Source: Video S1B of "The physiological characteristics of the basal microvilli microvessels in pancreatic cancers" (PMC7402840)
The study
The authors examine blood flow and nutrient delivery in small vessels of pancreatic cancer, using perfused labels in tumour-bearing mice, immunostaining of mouse and human tissue, and clinical imaging of patients.

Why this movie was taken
It records the microcirculation in a living patient by probe-based confocal laser endoscopy (Cellvizio). The single greyscale channel shows fluorescein, so brighter means more fluorescein signal. There is one panel, a circular field of view on black. The printed clock runs from 11:48:04.38 to 11:48:29.94 UTC (about 26 s); about 301 distinct frames suggest roughly 0.09 s per frame. Scale bar 20 µm. No structures are labelled in the frames.

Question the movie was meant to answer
What do the microvessels and the surrounding tissue look like in this pancreas, and how does fluorescein move through them, if at all?

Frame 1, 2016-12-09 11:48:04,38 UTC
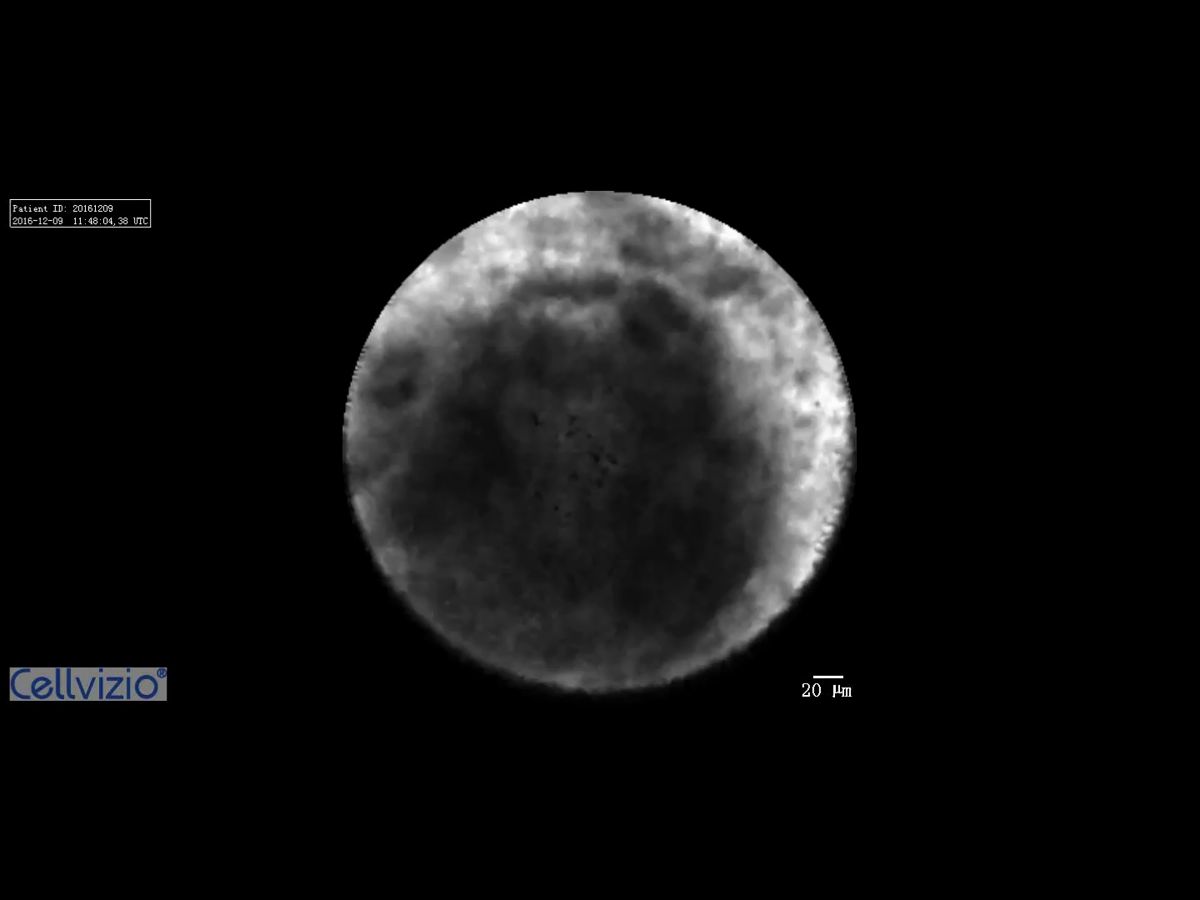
In this living pancreas, blood should be delivering fluorescein to the tissue. The dye is small and only partly bound to albumin, so it travels in plasma, crosses the capillary wall and spreads through the interstitium. Perfused vessels normally appear as bright channels in which red cells, which exclude the dye, pass as dark shadows. Healthy pancreas has closely packed acini with a dense capillary net. Pancreatic cancers typically have abundant fibrous stroma and sparse, often compressed vessels, and the recording tests how dye reaches and moves through such tissue.

Here fluorescein already occupies a mottled rim of tissue, probably leaked into the matrix, while a region roughly 200 µm or more across holds little signal. That region could be a compact cell mass that excludes dye, poorly perfused tissue, a duct or cyst lumen, or simply poor probe contact. Smaller dark bodies, tens of micrometres long, lie within and beside the bright rim and may be cell clusters or glands cut across. No regular acini or clear vessel walls can be made out, so neither cancer nor healthy pancreas is established. The tiny central specks could be marks on the probe rather than cells, and flow cannot be judged from one frame.

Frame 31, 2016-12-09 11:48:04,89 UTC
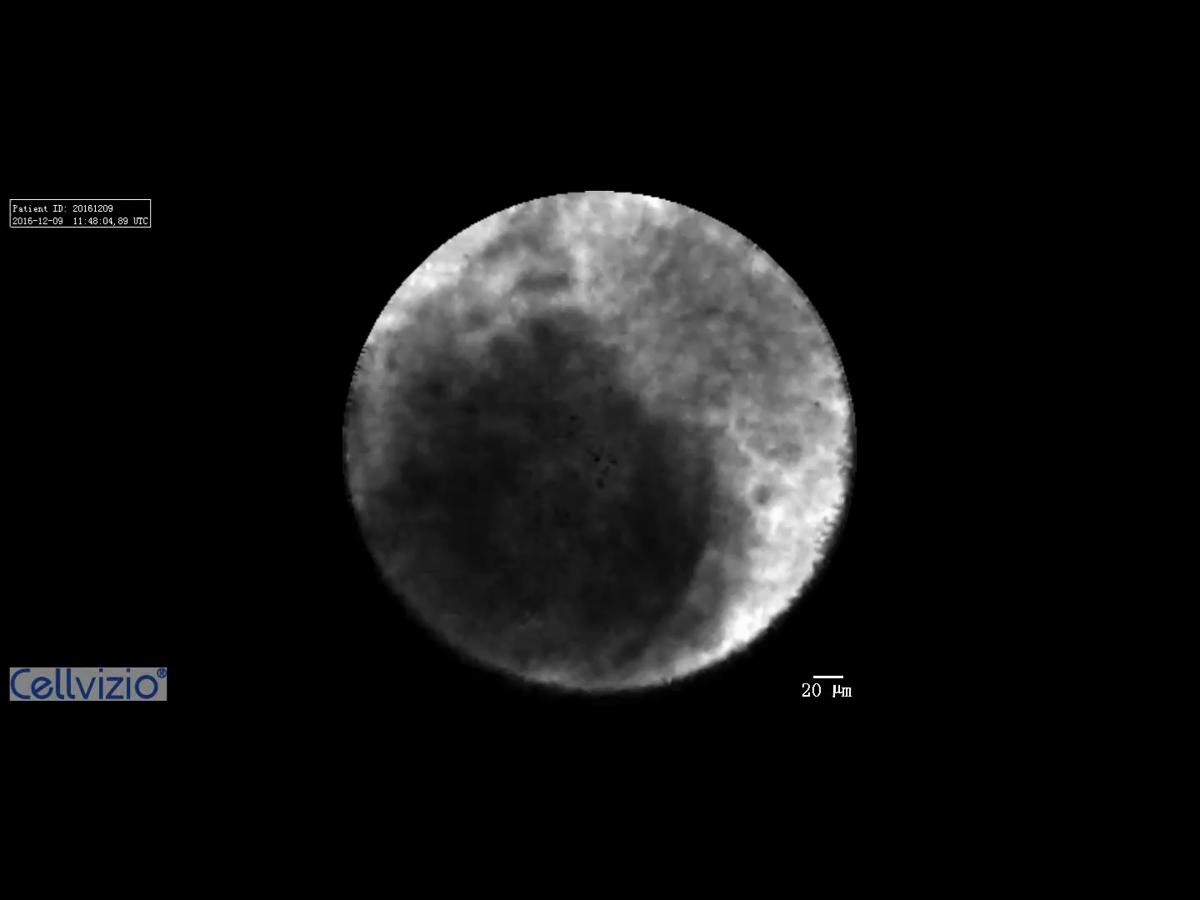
The probe is probably now sampling a different part of the tissue, with the organ carried by breathing, pulse or the operator's hand, rather than fluorescein flooding new tissue. The dye-poor region barely changes for the first quarter second, then its margin retreats by some 60 µm within about another quarter second. Even freely diffusing fluorescein would need seconds to cross that distance. The paired dark bodies on the opposite side also vanish, as expected if the section or contact shifted. The main cluster of central specks stays in place while the tissue changes, which supports their being marks on the probe.

The newly exposed tissue holds a moderate, finely mottled signal, so dye had presumably already leaked among its cells. Thin brighter strands, several micrometres wide, branch along its border beside a dark body about the size of one cell. They could be capillaries or dye-stained collagen; no red-cell shadows can be followed along them, so flow remains unproven.

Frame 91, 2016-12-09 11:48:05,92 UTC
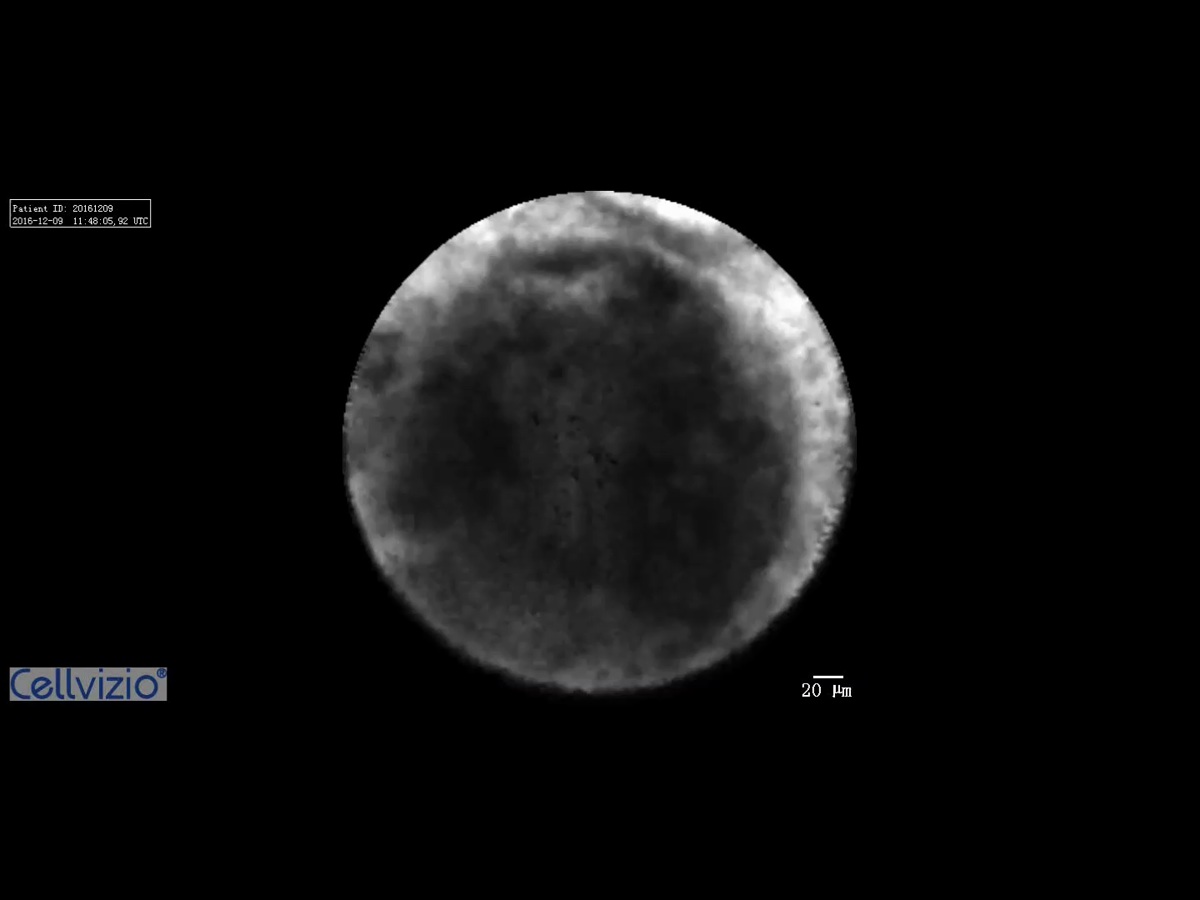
The pancreas keeps shifting against the probe, and the dye-poor region's return confirms that its earlier retreat was not fluorescein arriving. A cell-sized dark body beside the bright strands slides about 50 µm in a third of a second, and a similar body, probably the same one, reappears near its old place soon after. Breathing, pulse or hand movement would do this; flow along a vessel would not normally reverse so quickly.

In the last half second the dye-poor region spreads back over the mottled tissue, its margin moving at least 50 µm. Tissue could not clear its leaked dye that fast. The low signal is again roughly centred, within a surrounding brighter rim, which makes poor contact or a fluid gap under the probe more likely, though a lumen or compact cell mass remains possible.

A curved dark band now lies against a brighter streak, perhaps a stromal fold or an unperfused vessel. No red-cell shadows can be followed, so perfusion remains unproven.

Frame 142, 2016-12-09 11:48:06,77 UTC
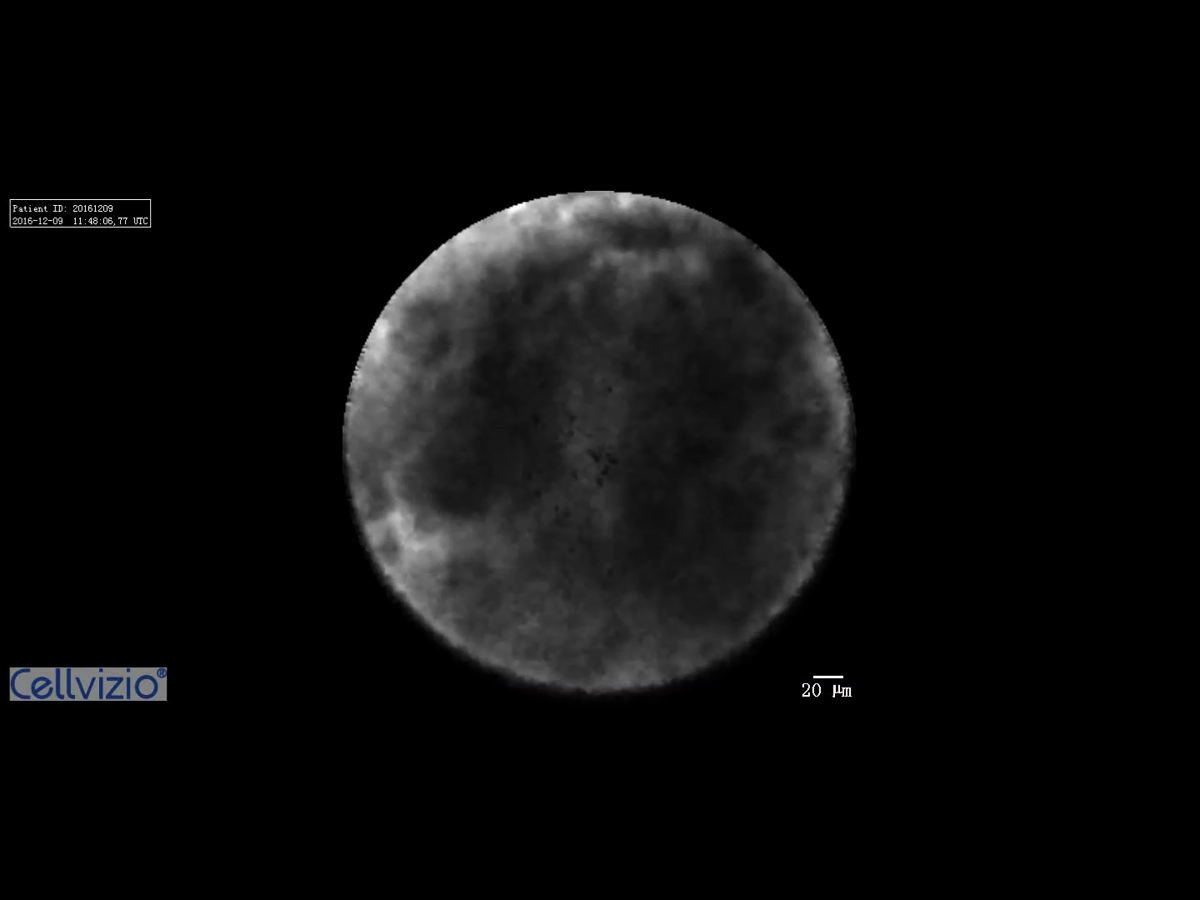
The pancreas slides as a sheet beneath the probe, carrying its existing fluorescein pattern along. A short bright streak near the curved dark band moves about 50 µm in the first quarter second, nearly stops, slips back slightly, then advances again. A cell-sized dark body across the field moves the same way, though less far, so the tissue may also be stretching. This halting course fits breathing, pulse or hand movement.

The bright tissue on the leading side largely leaves view, so its loss does not show dye washing out. The dye-poor region's margins on both sides shift with the tissue while the central specks stay put. This weakens my earlier preference for a contact gap and favours a real patch that takes up little dye. Faint mottling inside it suggests cells or dense stroma rather than empty lumen.

At the trailing edge, dye-rich matrix or leaky vessels now surround a dark body roughly 15–20 µm across, probably a cell or small cluster. No red-cell shadows reveal flow.

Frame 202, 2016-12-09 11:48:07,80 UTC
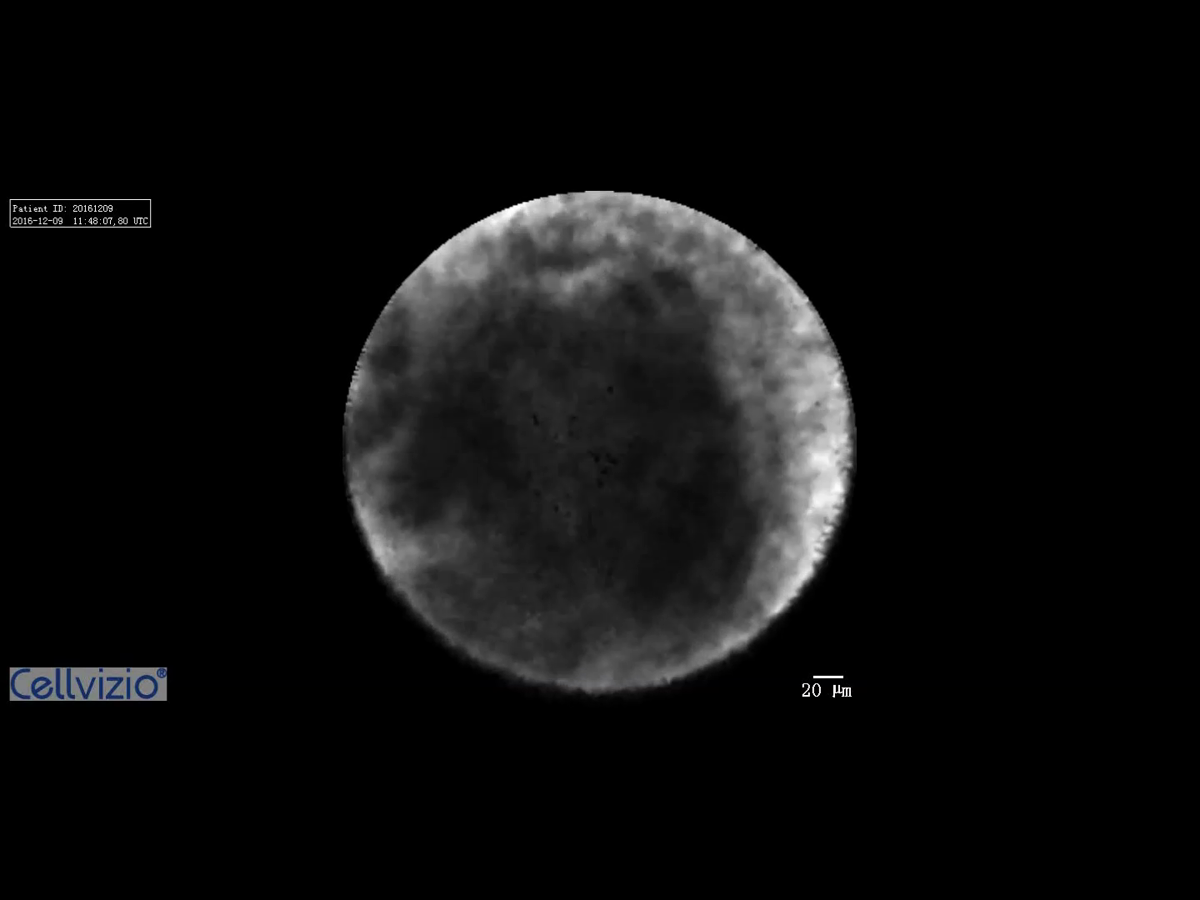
The pancreas reverses and slides back under the probe, bringing fluorescein-rich tissue in beside the dye-poor patch. The bright streak drifts outward by some 15–20 µm for about a third of a second and eases back over the next third. It then moves 40–50 µm inward in the last third of a second, undoing the earlier outward slide. The patch's bright border comes in the same way, so this is tissue already holding dye, not a wave of perfusion. The dark body on the opposite side follows only about half as far, so the patch probably deforms or is cut at a new depth.

The arriving tissue has bright matrix around dark spots roughly 5–10 µm across, perhaps cells amid leaked dye. Its fairly sharp, curved border suggests a structural boundary, such as a cell nest or lumen against stroma. The faint central glow stays with the probe specks, then dims, so my earlier evidence for cells inside the patch is weak. No red-cell shadows show flow.

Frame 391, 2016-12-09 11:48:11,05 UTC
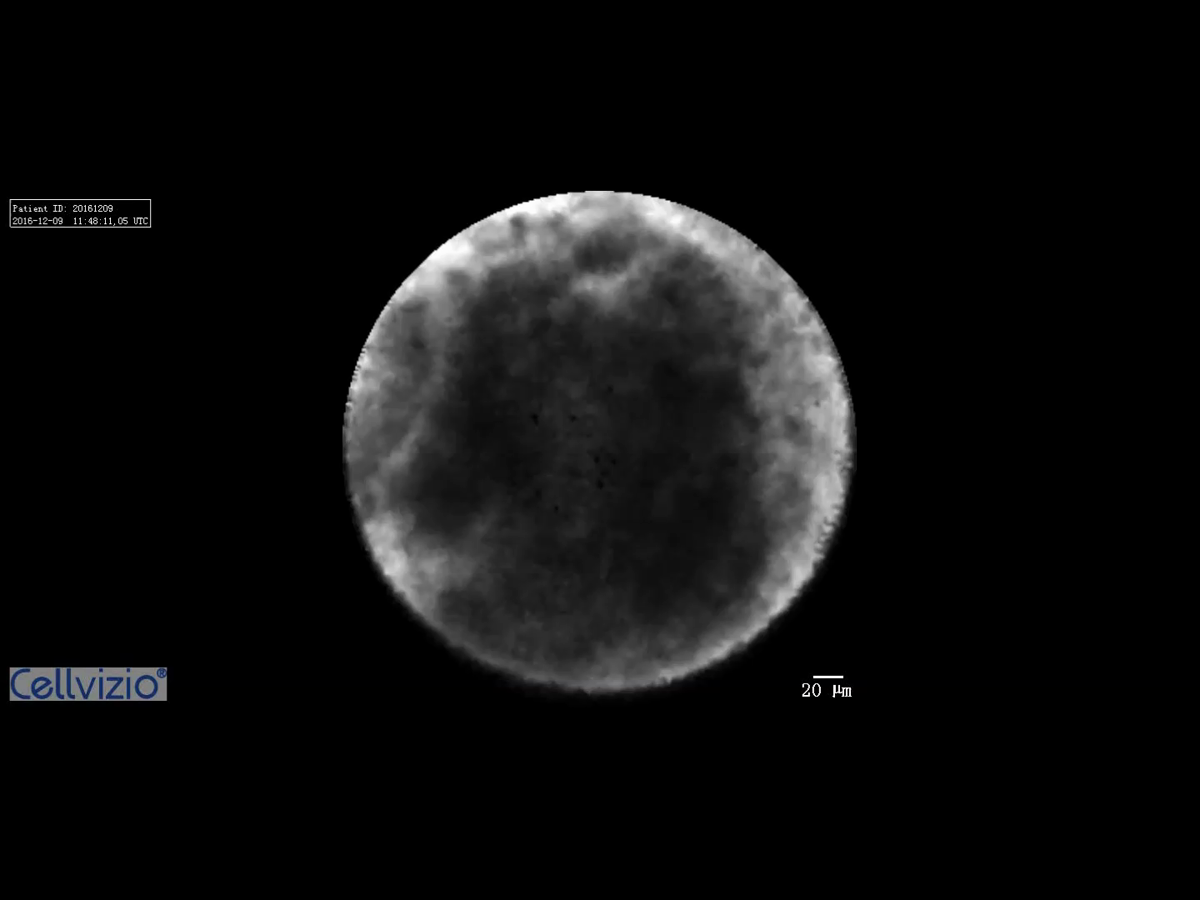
The pancreas rocks back and forth under the probe, and its fluorescein pattern travels with it. Dye-rich tissue advances for about a quarter second and stays in for over half a second. It is then drawn out by some 70 µm near the upper border within about a third of a second, rests, returns over about a second, and withdraws again. The two advances peak about two and a half seconds apart and bring back a similar slanted border and dark-spotted matrix. The withdrawals are quicker than the returns. That could be fast breathing, perhaps with a pulse added, though hand movement is not excluded. The near-repeat strengthens the case that the dye-poor patch is a lasting tissue compartment rather than a contact gap, and shows no obvious dye filling over these seconds.

The dark spots in the bright matrix are now clearer and roughly 10–15 µm across, about cell size, as expected if dye sits between cells that exclude it. On the opposite side, dye-bearing tissue slides in with a thin, gently curved bright strand about 100 µm long along the patch. It could be a capillary, or dye-stained collagen or basement membrane. No red-cell shadows travel along it, so perfusion is still unproven.

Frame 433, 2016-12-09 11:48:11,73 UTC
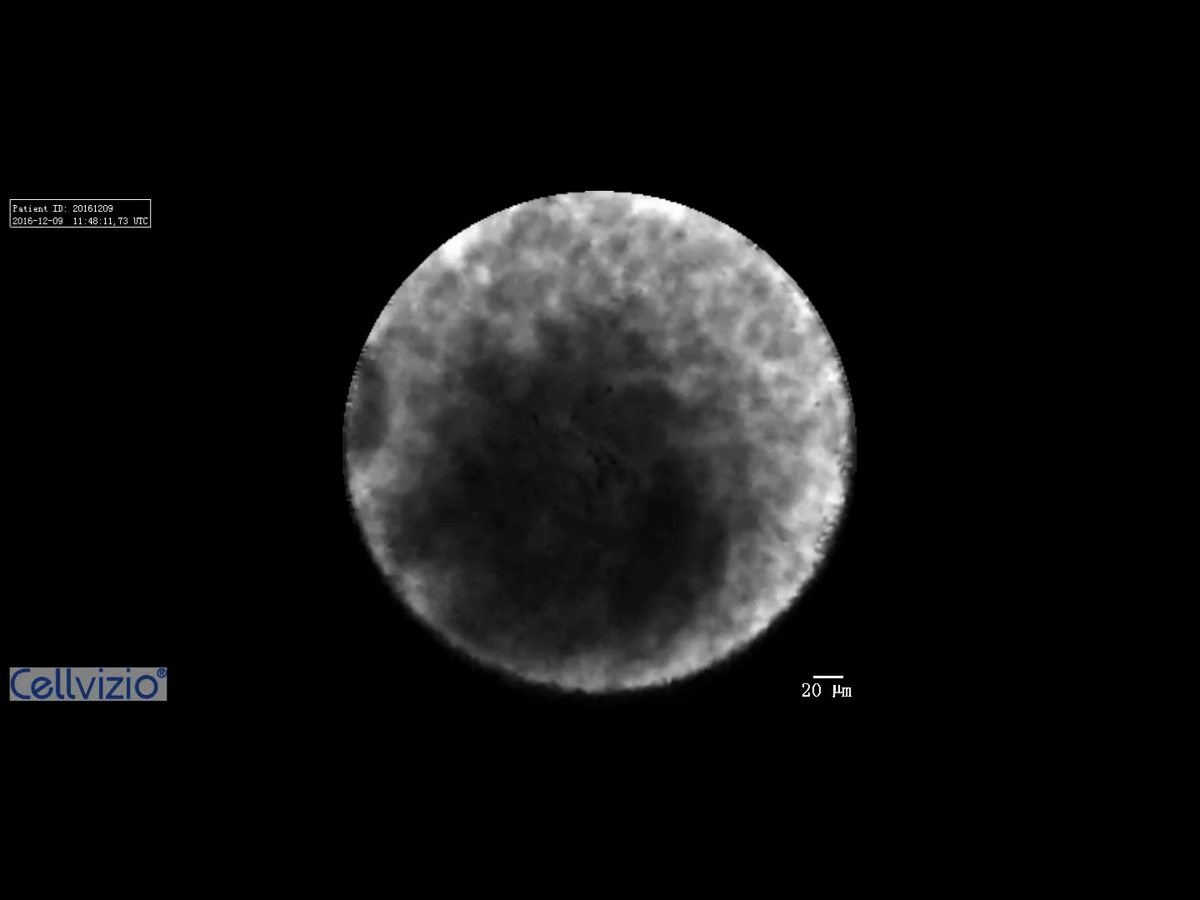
The pancreas slides again beneath the probe, bringing tissue already loaded with fluorescein across the dye-poor patch. An elongated dark body, roughly 25 by 65 µm, travels some 50 µm toward the field edge. Most of this shift takes about a third of a second, then slows. A faint strand at the patch's opposite margin moves sideways with little of the downward shift, so the tissue is probably shearing. Because the strand travels with tissue, part of the dim area holds real structure, although the fixed bright rim means uneven probe contact may still exaggerate it.

The incoming tissue forms a fine mesh around dark spots about 10–15 µm across, probably dye outlining cells, though capillaries could contribute. The curved strand seen earlier now borders the elongated body, suggesting stained matrix or a small vessel beside a gland or cell nest. The short bright streak merges into the mesh as the section changes. No red-cell shadows reveal flow, and the mesh alone does not distinguish normal acini from tumour.

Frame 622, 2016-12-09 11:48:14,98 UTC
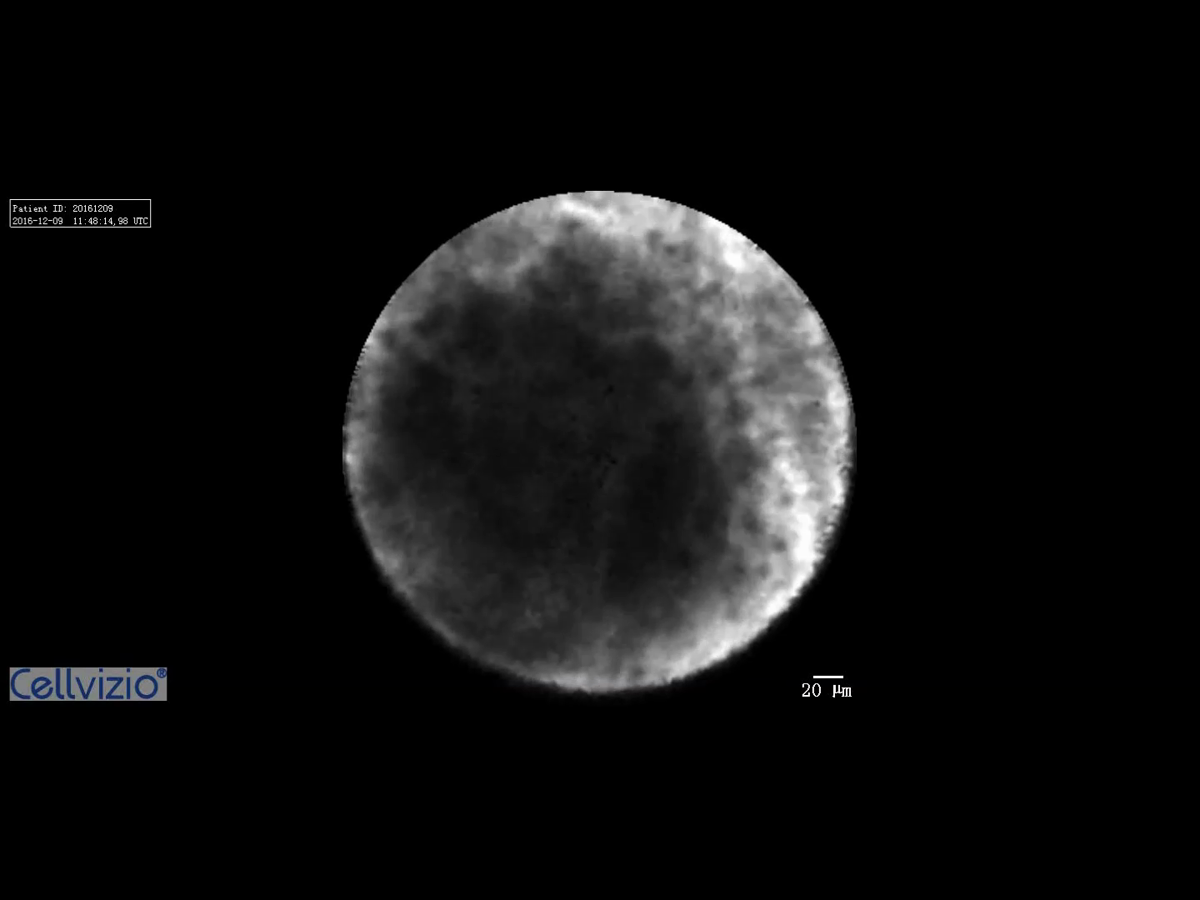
The pancreas swings dye-loaded tissue over the probe, then draws it back. Within 0.6 s, mesh-like tissue reaches the field centre and cuts the dye-poor patch to a sharply curved remnant; over the next two seconds the patch regains most of the field. The centre can therefore give good signal, which argues further for a real cell nest, lumen or poorly supplied compartment, though weaker contact may enlarge it now. This advance peaks only about one and a half seconds after the last, and a smaller one follows near 13.6 s on the clock, so regular breathing is less convincing than I suggested.

An intensely fluorescent area with a ragged lower edge enters beside the elongated dark body near 13.05 s as it returns. It stays about a second, through the smaller swing, then leaves. Its signal is too bright to show any inner structure. It could be a pool of leaked dye or blood, or a plasma-rich vessel, but no smooth wall supports the vessel reading. It comes and goes as the tissue slides, so it need not be a bolus. A forked bright strand at the patch border could be a septum or capillary. No red-cell shadows can be followed, so flow remains unproven.

